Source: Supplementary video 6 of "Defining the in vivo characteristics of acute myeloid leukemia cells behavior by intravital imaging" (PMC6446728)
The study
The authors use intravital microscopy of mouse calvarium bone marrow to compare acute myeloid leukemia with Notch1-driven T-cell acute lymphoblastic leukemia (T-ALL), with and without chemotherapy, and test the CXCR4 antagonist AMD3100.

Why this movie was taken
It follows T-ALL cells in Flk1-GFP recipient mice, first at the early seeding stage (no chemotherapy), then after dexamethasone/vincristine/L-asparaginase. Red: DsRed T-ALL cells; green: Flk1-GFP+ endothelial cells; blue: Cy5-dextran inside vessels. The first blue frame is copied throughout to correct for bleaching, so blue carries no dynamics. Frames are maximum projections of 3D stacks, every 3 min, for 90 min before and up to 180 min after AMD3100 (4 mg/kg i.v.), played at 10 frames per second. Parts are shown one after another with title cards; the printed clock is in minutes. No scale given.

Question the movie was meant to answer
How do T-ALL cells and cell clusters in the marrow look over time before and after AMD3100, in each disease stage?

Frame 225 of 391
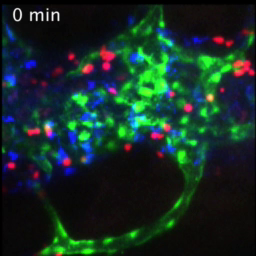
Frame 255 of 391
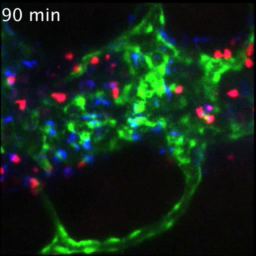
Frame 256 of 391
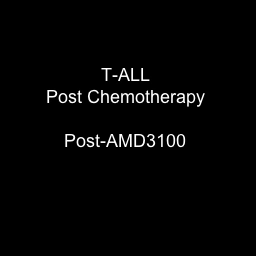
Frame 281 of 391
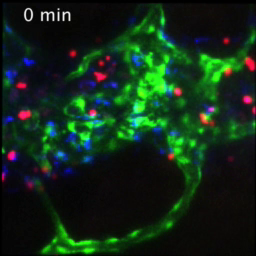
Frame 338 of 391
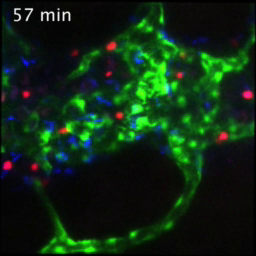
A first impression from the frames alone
One small region may be a repeated death and clearance site, before and after AMD3100. Lymphoblasts at this site give way to small bodies in line by 63 min of baseline. Small bodies remain at 90 min, a fragment string is marked at 6 min after AMD3100, and one remnant persists until about 144 min. A further cell lies beside that remnant at 99-111 min. A faint DsRed or dextran haze lies beside the string around 51-81 min. Several cells ending or pausing at one place, next to a hazy body, fit a fixed phagocyte or a locally harmful spot. They would also mean the marked death belongs to a process already running before the drug. Chance overlap of a few cells and remnants is possible.

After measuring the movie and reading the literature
Some leukaemia cells were dying before the drug
In one chemotherapy-treated marrow field, two leukaemia cells broke into small fading bodies before the CXCR4 blocker was given, and a leftover of one lies inside a circle later labelled as cell death after the drug, but nothing shows that the spot itself is dangerous to cells.

Two limits come first. Nothing in this movie marks apoptosis or phagocytes, and the injection gap was not recorded, so cell death and clearance are read from shape and fading. The test that a fixed death site needs, clustering beyond cell density, came out negative.

What is seen is narrower. At about 51-54 min of baseline a small, separate lymphoblast splits into two still bodies that dim or shrink. Imaging restarts 15 min after AMD3100. One body is still there, within 1-2 pixels and almost the same in size and brightness, with a faint partner where the other had been and a third body beside them. The authors' oval at 6 min surrounds all three. Only its lower bodies are new, and one may be a whole cell that moves off. In the same field a motile lymphoblast becomes two bodies at 63 min of baseline and fades out.

So there are two baseline events in one field of one mouse, and a pre-drug remnant is shown in one of the four death labels of this part. Two other labels have no tracked body before the drug, and one is undecided. Neither of the two other T-ALL movies gave a confirmed baseline fragmentation; one has a plausible shrinking cell. The legend calls the marked deaths caused by AMD3100 and Figure 4d plots only red intensity. The baseline events show that some death precedes the drug; they do not measure a rate, and AMD3100 may still add to it. The last remnant appears after the drug, keeps its brightness for about 80 min and is lost by about 159 min.

The special-site claim is weak. The place is among the most visited by lymphoblasts, and three of 15 candidate sites within 12 pixels is expected by chance in 14-61% of density-weighted draws. Intact cells pass through and leave.

A faint haze beside the bodies carries red and a little blue beyond DsRed spill. Blue here is not a copied frame, contrary to the legend, so this could be a dextran-loaded phagocyte holding debris; marrow macrophages clear leukaemic apoptotic bodies. But the blue excess is 6-9 grey levels and is absent in several baseline frames.

The best reading is ordinary ongoing death in this field, cause untested, with one pre-drug remnant inside a post-drug label. Deaths per cell-hour before and after injection, from the original stacks with caspase and macrophage reporters, would decide it.

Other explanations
1. One resident phagocyte collecting debris (about 20%), with or without raised killing there (about 5%). For: bodies stay within a few px beside a haze with DsRed and some blue beyond spill that lasts about as long as the last body. Against: no marker, 6-9 grey levels in compressed projections, absent in several baseline frames, other purple hazy objects in the field, no clustering excess.

2. Locally harmful spot. For: 3 candidate events within 12 px. Against: chance probability 0.14-0.61, and intact lymphoblasts pass through or stay near and leave. Not supported.

3. All death was caused by AMD3100. Contradicted by the 2 baseline events. But D, and the bodies at the 54- and 99-min labels, have no tracked pre-drug body and may be post-drug deaths. Body A's match across the gap is strong but not recorded.

4. Unrelated cells crossing at different depths. Explains the large bright cells and perhaps the (109,79) body at 6 min; does not explain small bodies that stay and fade in place.

5. Bleaching or focus drift. Against: D held its brightness for about 80 min while A and C faded beside it, and green did not move. Late dimming may include bleaching.

6. Cell division. Against: the products are small, still and fading.

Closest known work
Nearest opened paper: PMC6446728, the source. Same movie and the same string marked as death; new here are the 2 baseline events and the pre-drug remnant in 1 of 4 labels.
PMC8884913 (opened, passages): bone marrow macrophages clear dead and dying AML cells and apoptotic bodies by LC3-associated phagocytosis; same process as the phagocyte idea, but AML and no tracking of one site in the passages read.
PMC4622648 (opened, passages): one mouse macrophage engulfed five antibody-coated Daudi cells over 800 s; one phagocyte with many targets, but in culture and antibody-driven.
PMC5617392 (opened, passages): lymphoblasts engulfed alive and then dying under anti-CD47, in culture.
PMC10027704 (opened, no passage matched my terms; abstract only): efferocytosis in the leukaemia microenvironment.
PMC5048169 (abstract only): intravital Kupffer-cell phagocytosis of B cells after anti-CD20, in liver.
PMC4940228: not available.

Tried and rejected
Spatial clustering: three-site group P 0.22-0.43 with a combined reference and 0.14-0.61 with pre-drug references; pairs within 12 px observed 3 against null means 1.4-4.1. The statistic does reach 5 on synthetic clusters, but power with 15 sites is low. Integrated brightness was spoiled by passing cells, so tracked peak values were used. Still-body counts in s003 and s005 were not used as deaths because the tracker also picks up static background specks (example). Tracks were checked for pre-drug bodies at the other three labels: none at 54 or 99 min, undecided at 51 min.

